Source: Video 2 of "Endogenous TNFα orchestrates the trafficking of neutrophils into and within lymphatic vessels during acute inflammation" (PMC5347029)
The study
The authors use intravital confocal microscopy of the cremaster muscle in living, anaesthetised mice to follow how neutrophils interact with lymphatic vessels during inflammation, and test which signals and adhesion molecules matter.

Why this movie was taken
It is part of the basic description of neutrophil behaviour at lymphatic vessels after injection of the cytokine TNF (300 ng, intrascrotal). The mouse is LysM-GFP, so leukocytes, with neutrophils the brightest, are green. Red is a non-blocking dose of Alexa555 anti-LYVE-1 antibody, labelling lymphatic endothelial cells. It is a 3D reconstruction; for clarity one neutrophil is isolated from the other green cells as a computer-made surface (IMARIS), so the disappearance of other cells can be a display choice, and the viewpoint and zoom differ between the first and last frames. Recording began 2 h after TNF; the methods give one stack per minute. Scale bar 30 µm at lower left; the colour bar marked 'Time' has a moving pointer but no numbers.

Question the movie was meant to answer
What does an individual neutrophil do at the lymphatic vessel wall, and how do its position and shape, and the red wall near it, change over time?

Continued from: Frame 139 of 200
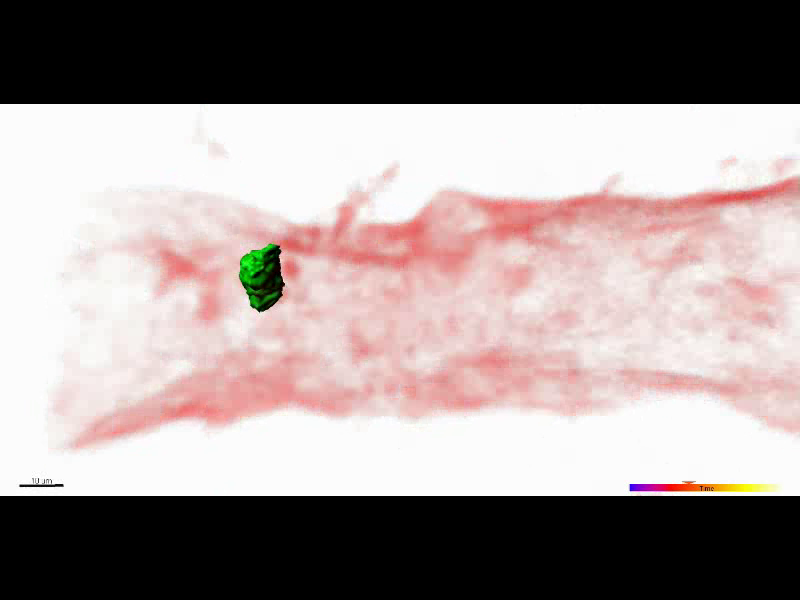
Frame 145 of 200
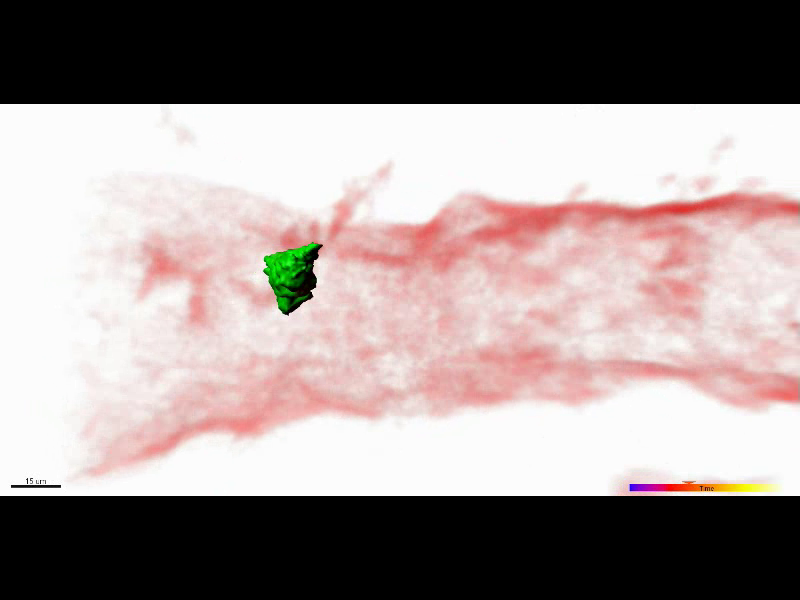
The neutrophil is still lodged partway through the lymphatic wall at the same tissue moment: the time pointer has not moved, and the vessel is being turned rather than the cell crawling. It appears to slide away from a branched LYVE-1 patch toward the base of the macrophage-like process. It also covers a LYVE-1 spot beside it while uncovering a streak on its other side. This is parallax, so the cell and these structures lie at different depths.

The turn reveals more of the cell's form. Its compact profile gradually becomes a wedge, with a broad outer end bearing a pointed corner and a deep end tapering toward the vessel midline. That fits a narrow part inserted ahead of a bulkier rear, and makes my earlier estimate that most of the body lies beneath the endothelium less certain. The cell and vessel both measure larger against the changing scale bar, so neither is swelling. Luminal entry remains unproven.

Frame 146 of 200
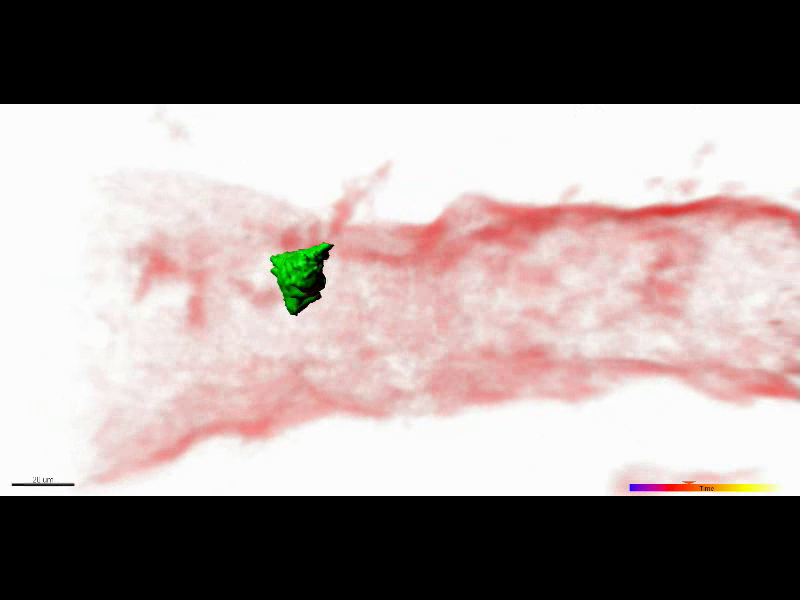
The neutrophil remains lodged partway through the lymphatic wall at the same tissue moment: the time pointer has not moved, so this is a small further turn of the vessel, not crawling. The cell slips another 2-3 µm or so away from the branched LYVE-1 patch and uncovers more of the neighbouring streak. As its wedge form is kept, this is parallax, again showing that cell and patch lie at different depths.

The neutrophil now measures about 22 µm from its broad outer end to its deep tip, against 15 µm when compact, but the vessel has grown against the scale bar in the same proportion, so that length has not really increased. What the turn has revealed is breadth: relative to the vessel the cell is about half as wide again as in its compact view. Part of its body had therefore been hidden along the line of sight, which fits a cell inserted into the wall rather than one lying flat on it. No LYVE-1 boundary can be traced across the cell in this faded wall, so the tip could be in the lumen or still beneath endothelium.

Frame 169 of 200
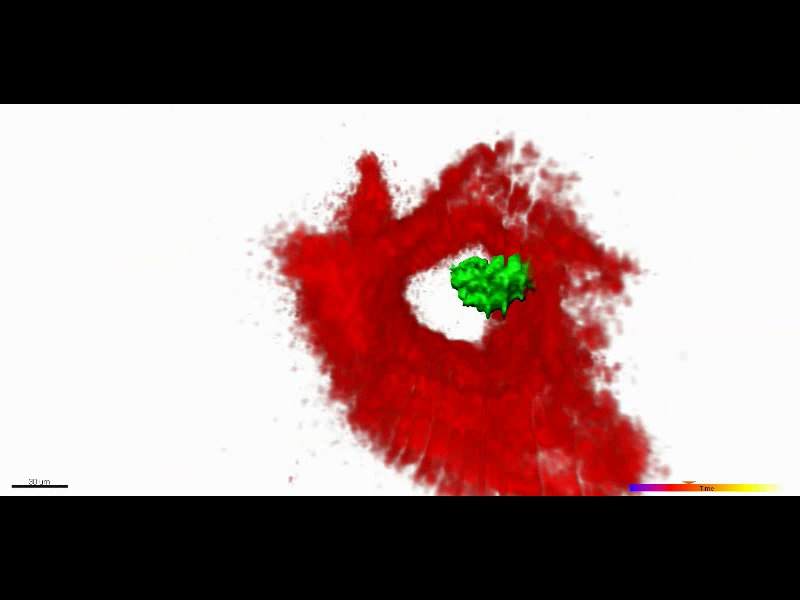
The neutrophil is now seen reaching through the wall, with most of its body inside the lymphatic lumen and one end still at the endothelium. Tissue time has not advanced; the vessel has been turned until we look along its axis through the cut end. LYVE-1-labelled wall forms a ring around an open lumen, and when the wall is made opaque again the cell's inner part stays in plain view against the opening. Its outer end takes a LYVE-1 tint where it meets the ring, fitting a body whose rear is still crossing. With the earlier burial from outside, this is the best evidence yet for intravasation, and it restores my estimate that most of the body lies beyond the endothelium.

The cell appears much larger against the scale bar, but perspective and axial blur make that unreliable. Its evenly spaced ridges probably reflect optical sections rather than protrusions. The lumen is the vessel's own channel, not a breach; release from the wall is not shown.

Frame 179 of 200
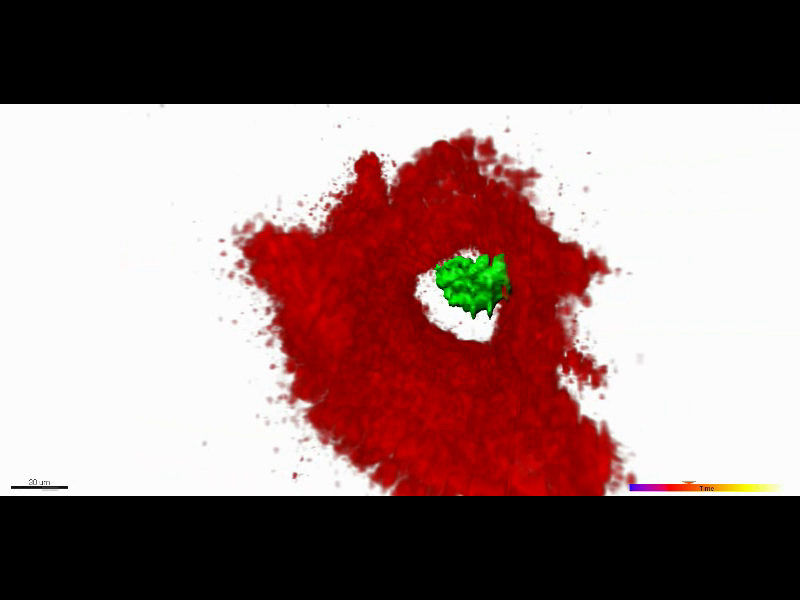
The neutrophil remains in mid-passage at the same tissue moment: most of its body projects into the lymphatic lumen and its outer end is still at the wall. The time pointer has not moved, so the cell is not advancing. A small turn gradually shifts it about 10 µm relative to the opening's rim, showing that cell and rim lie at different depths.

From this more axial view, about four-fifths of the visible cell's breadth is framed by the opening, compared with roughly half before; the rest still overlaps the wall. That strengthens the case for luminal protrusion, although a bend in the vessel could still mislead. As the wall grows more solid, a small LYVE-1 patch covers part of the outer end, fitting endothelium around a rear not yet released. This end probably remains attached by adhesion molecules, but the movie does not identify them.

Pale gaps across the wall fill together, so junctions are not resealing. The cell's form and ridges persist, so no new protrusion forms.

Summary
In TNF-inflamed cremaster, neutrophils that have left the blood gather around a LYVE-1-labelled lymphatic, and one is followed as it apparently enters. The recording begins about 2 h after TNF. The pointer has no numbers, but in the overview it crosses the bar in about 37 equal steps; if each is one stack per minute, the recording lasts a little under 40 min.

In the opening overview (frames 1 to about 37), two GFP-bright cells on the trunk become veiled by LYVE-1 signal at fixed sites (frames 13-16 and 19-21), and a mixed-signal cell travels along the trunk. A dense cluster forms beside the trunk and persists; its apparent shrinking is mostly tissue leaving the imaged depth. Tissue time then returns to its start and stays there while one neutrophil is isolated (to about frame 80). When time restarts, this cell extends lobes and prongs (frame 83). It crawls about 13 µm along the wall in roughly a fifth of the recording, alternately stretching and compacting (frame 106). It then stops, and endothelium progressively covers it within about a tenth of the recording (by frame 129).

By roughly 40% of the recording, about 15 min in if no stacks were skipped, time is held again. Fading and turning the vessel show the cell straddling the wall, its inner part apparently in the lumen (frames 135-179). Actin protrusion and myosin contraction probably drive these steps, but neither was imaged.

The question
The movie answers this largely. The neutrophil probes, crawls on the outer wall, compacts and appears to pass inward. Its position and shape changes are clear in frames 83-129, and the overview shows the cell at that site becoming mixed-signal at the same pointer position. The end-on view at frame 179 gives the best evidence for entry, with about four-fifths of the visible cell's breadth framed by the vessel opening and its outer end at the wall. In the overview the mixed-signal cell stays near its entry site for at least six more time points, then the site leaves the field, so release into the lumen is not shown. Perspective makes lengths unreliable once the view turns: the apparent growth from 15 to 22 µm (frames 139-146) is matched by the vessel.

The LYVE-1 wall comes to cover the cell (frames 106-129) without a wide breach or dilation. Most pale patches change with rendering or angle, so they do not show junctions opening. A second cell behaves similarly in the overview, but two cells cannot show how common this is.

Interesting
1. A mixed-signal cell moves nearly 40 µm along the trunk away from the junction (frames 24-37), about 3 µm per time point, while the followed cell stays near its entry site after burial. Some neutrophils may crawl within the vessel rather than being swept away. Moderately sure of the movement; unsure that it is luminal, and its track is faint for two or three time points. Test with cross-sections of each stack and tracking of several cells.

2. The cell shows no clear hourglass waist while straddling the wall (frames 138-146), and its burial site lies over 10 µm from the LYVE-1-poor speck. It may slide obliquely under a loose endothelial flap rather than squeeze through a tight pore. In mouse initial lymphatics, flaps guard openings of about 0.5-1 µm and bend inward as leukocytes enter [PMC6426755]. Low confidence, because surface smoothing hides constrictions. Test with VE-cadherin or PECAM-1 labelling and correlative electron microscopy.

3. Probable perivascular macrophages line the vessel. Neutrophils crowd between one and the branch (frames 1 and 60), and another's process lies near the entry site (frames 139-145). Macrophages might guide entry, but parallax shows that closeness can mislead. Low confidence. Test by measuring 3D distances against randomised positions, and by depleting macrophages.

